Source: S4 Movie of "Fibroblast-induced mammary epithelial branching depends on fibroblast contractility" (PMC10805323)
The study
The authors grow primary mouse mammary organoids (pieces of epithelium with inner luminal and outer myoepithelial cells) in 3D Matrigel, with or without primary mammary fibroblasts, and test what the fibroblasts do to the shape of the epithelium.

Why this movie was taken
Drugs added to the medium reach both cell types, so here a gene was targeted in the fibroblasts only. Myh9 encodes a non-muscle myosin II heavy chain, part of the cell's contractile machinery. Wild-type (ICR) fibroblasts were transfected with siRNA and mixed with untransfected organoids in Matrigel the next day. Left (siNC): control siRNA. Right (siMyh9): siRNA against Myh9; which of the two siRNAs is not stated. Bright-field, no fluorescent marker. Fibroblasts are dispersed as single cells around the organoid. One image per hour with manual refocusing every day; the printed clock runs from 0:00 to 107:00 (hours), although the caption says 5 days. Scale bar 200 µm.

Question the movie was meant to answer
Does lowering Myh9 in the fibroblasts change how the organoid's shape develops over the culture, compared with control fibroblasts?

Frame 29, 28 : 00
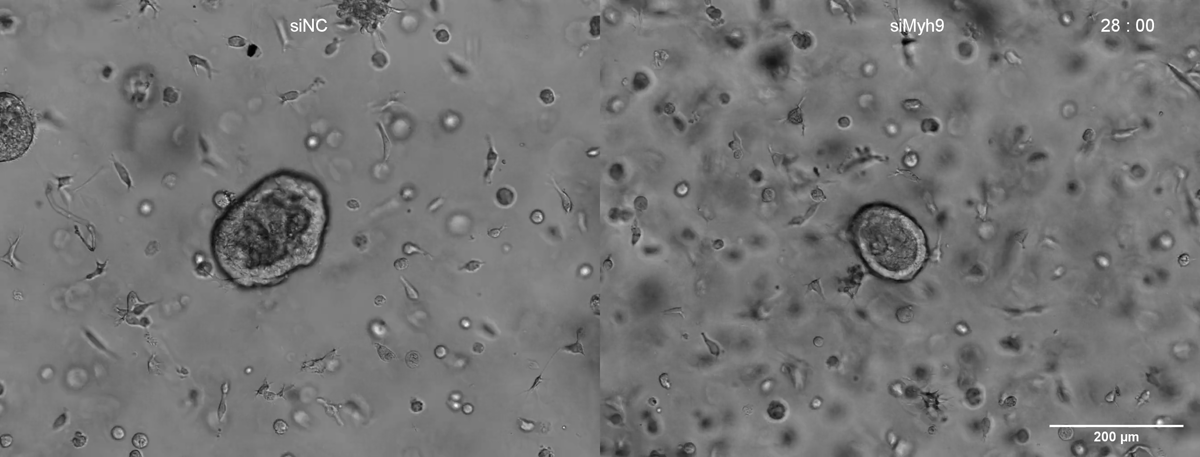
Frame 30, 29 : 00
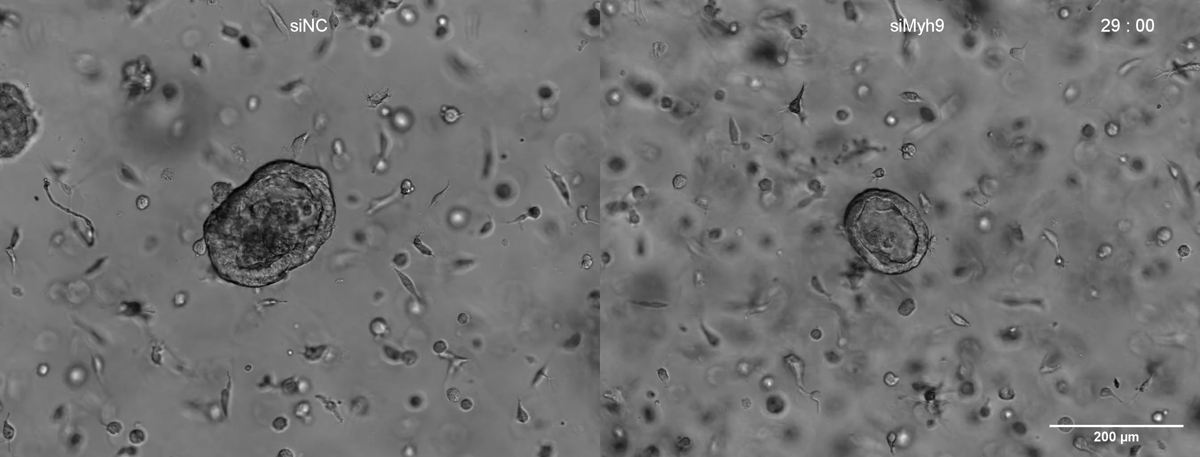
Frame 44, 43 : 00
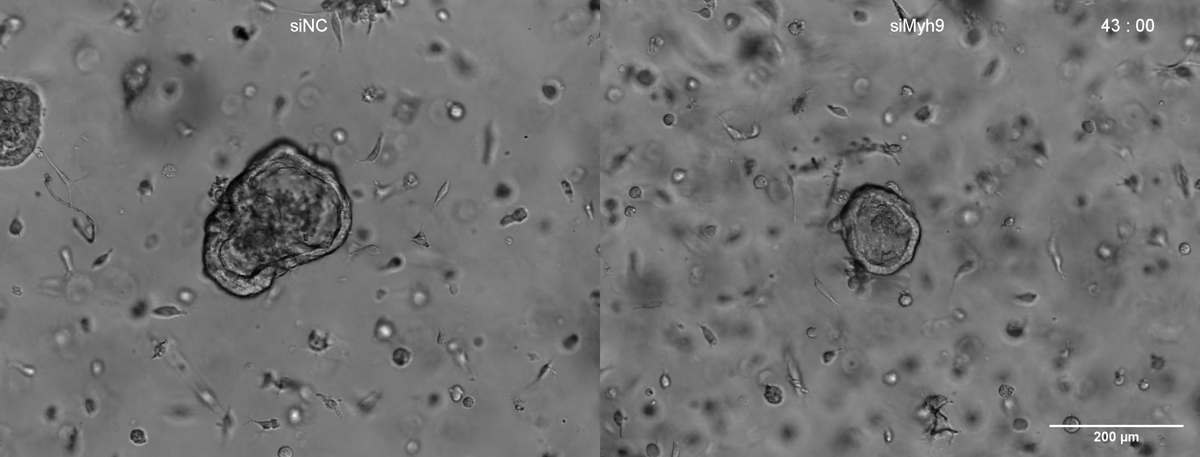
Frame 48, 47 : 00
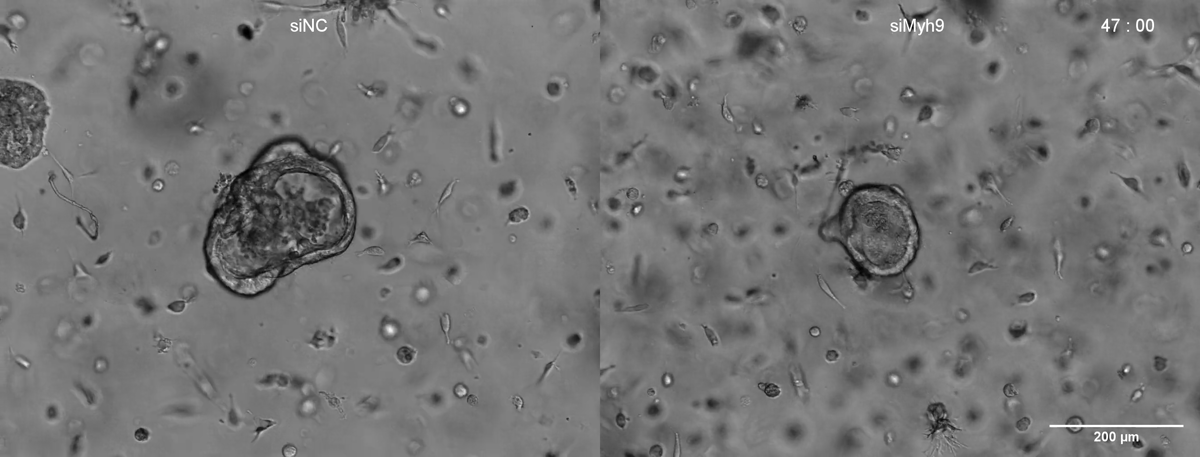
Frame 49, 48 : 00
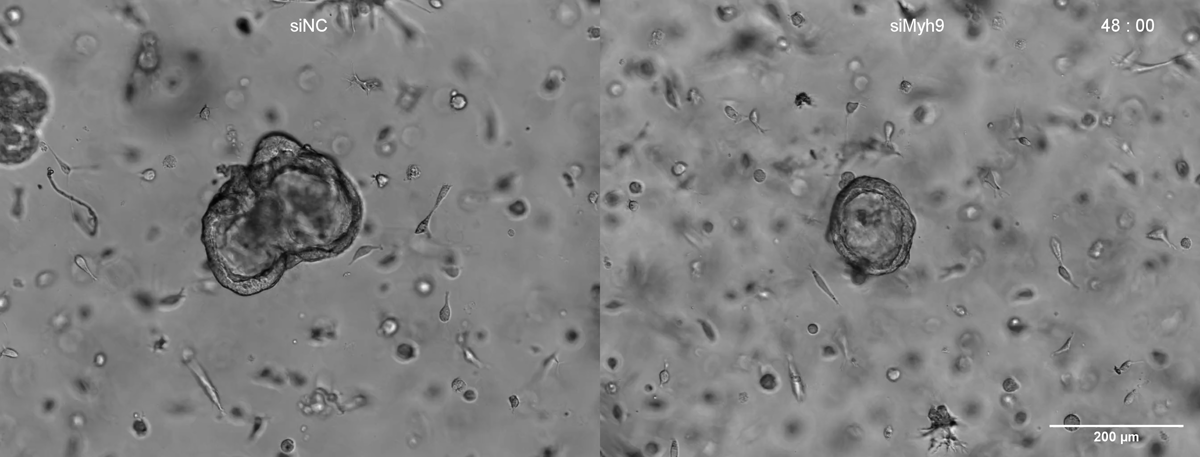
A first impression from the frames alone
First bud site is marked by a pointed apex hours before the bulge, near where a spiky cell sat earlier. Frames: at 27-30 h a spiky, probably fibroblast cell lies just above the control organoid and directs a process toward its border. At about 36-43 h the smooth wall beneath becomes a sharp apex. By 45-48 h the apex has become a pale, cell-filled dome, which becomes the necked bud. The apex reaches roughly the place in the gel where the spiky cell had been. Inference: a local pull or cue may select the bud site before cells accumulate there. This would revise the earlier view that no visible fibroblast preceded the bud. The cell cannot be followed through the 29 h refocus, and only blurred shapes are seen there afterwards.

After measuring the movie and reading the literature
Fibroblast touches near where first bud forms
In one control organoid a spiky cell, probably a fibroblast, reaches the surface hours before one bud rises close by, but the touch lies nearer the later bud's edge than its tip, and fibroblast touches are so common that the match could be chance.

The claim that a fibroblast contact selects the bud site cannot be tested here: it rests on one contact and one bud (1 of 1), with no cell label, one focal plane and no ablation. The test that could be run, the order of events in other movies, was split.

Mammary organoids grown with fibroblasts swell as cysts, collect fibroblasts on their surface, and fold into necked buds. The contact in this movie is real. After the 29 h refocus a spiky cell stands just above the control organoid and sends a process to its border. Contrary to the first reader, it can be followed after that refocus: on the border at 31 h, a spike at 32 h, lost in the rim by 33 h. It cannot be identified before 29 h. That it is a fibroblast is inferred from its shape.

The "apex" is less simple. A nub and sharp corner appear at 36-37 h at the x of the contact, then vanish at 38 h (normalised curvature 4.6, 4.4, then 2.1). A broader ridge rises from 39 h about 18 µm to the left, peaks at 42-44 h and becomes the dome. A gel landmark does not make this sideways step. The bud axis settles 30-37 µm left of the contact, so the contact lies nearer the later right neck than the tip. Other blurred cells lie at that flank and above the apex. A corner at 23 h gave no bud there in the window examined.

Elsewhere, in the S5 control the border is drawn to a point on an unlabelled cell from about 27 h, and the lobe fills this tent by 40 h; several other contacts on it were not scored. In S2 the lobe swells first and a spiky cell tethers its tip only at 39-41 h. In S1 fibroblasts lie mainly beside concave flanks. On the siMyh9 side a pointed cone forms and is not seen after a refocus.

Chance is a serious rival. The authors' plots show about 4-7 new contacts per day on days 1-2 and 40-45% of cyst perimeter in contact. With three to five contacts in plane, one would fall this near the bud axis in 30-44% of random placements, a rough estimate.

The paper already states that contacts precede branching, shows arrival, flattening and a tented contact, and places fibroblasts at necks, not tips. Its authors argue that contacts become inward folds. This case fits that view at least as well as a tip-seeding pull. Left open is whether an outward tent can become a tip.

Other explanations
1. Local pull or cue at the contact seeds the bud tip (about 15%). For: nub at the contact x; in the S5 control a tented border tethered to an unlabelled cell (27-40 h) is filled by the lobe, and tdTomato enters the tent late, from about frame 77-81. Against: the first corner vanishes at 38 h and the lasting apex is about 18 µm away; in S2 the lobe swells at 30-37 h while a spiky cell stands clear of it and the tether forms only at about 39-41 h, although other labelled fibroblasts were already on that organoid's border; in S5 several other spiky contacts were on the border at the same time and their fates were not scored.
2. The 36-37 h nub is the flattened cell itself, or a rounding or basal cell, not epithelial bending (about 50% for this sub-event alone; compatible with the best explanation). A small round profile shows at 36 h. Untestable without a label.
3. Intrinsic growth or buckling with the cell as bystander (about 20%). For: lumen and wall are expanding, a bottom lobe thickens with a less clear contact, and corners come and go. Against: the authors report no branching without fibroblasts or FGF2.
4. Focus artefact (about 5%). The 36-44 h apex lies between refocuses (28/29 and 47/48 h), so it is not a refocus jump, but a dome rising from another plane is possible.
siMyh9 side: a cone with a pale tip grows at 39-47 h and is not seen after the 48 h refocus: either a pointed projection that gave no bud, or one that left the focal plane.

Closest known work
PMC10805323 (opened; source, nearest): same system; contact before branching, contractility needed, contacts proposed to set negative curvature at the neck. Left as new: only the unproven idea that a contact marks a bud TIP by an outward point.
PMC5640679 (opened): cancer-associated fibroblasts pull and stretch basement membrane, letting cancer cells through. Same: stromal pull on an epithelial boundary. Differs: colon cancer invasion, not budding.
PMC9536751 (abstract only): focal FGF-10 source induces airway buckling and several buds; a local cue without a pulling cell.
PMC10112963 (abstract only): mammary cleft formation with local slowing of cells; the abstract as returned mentions no fibroblast contact.
PMC10300433 (abstract only): mammary tip bifurcation with local cell-cycle and motility repression.

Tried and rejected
Texture-based segmentation merged attached cells with the organoid and its curvature was discarded; replaced by a dark-rim segmentation, which from 55 h captures the blurred cell above the bud (kR above 6, not used). Drift as cause of the apex shift rejected by a gel landmark (match fails at 47 h, score 0.39). A single continuous apex from 36 to 48 h rejected by the 38 h dip and the sideways step. A site-enrichment statistic was not run: one plane, unlabelled or mosaic fibroblasts, very few buds.

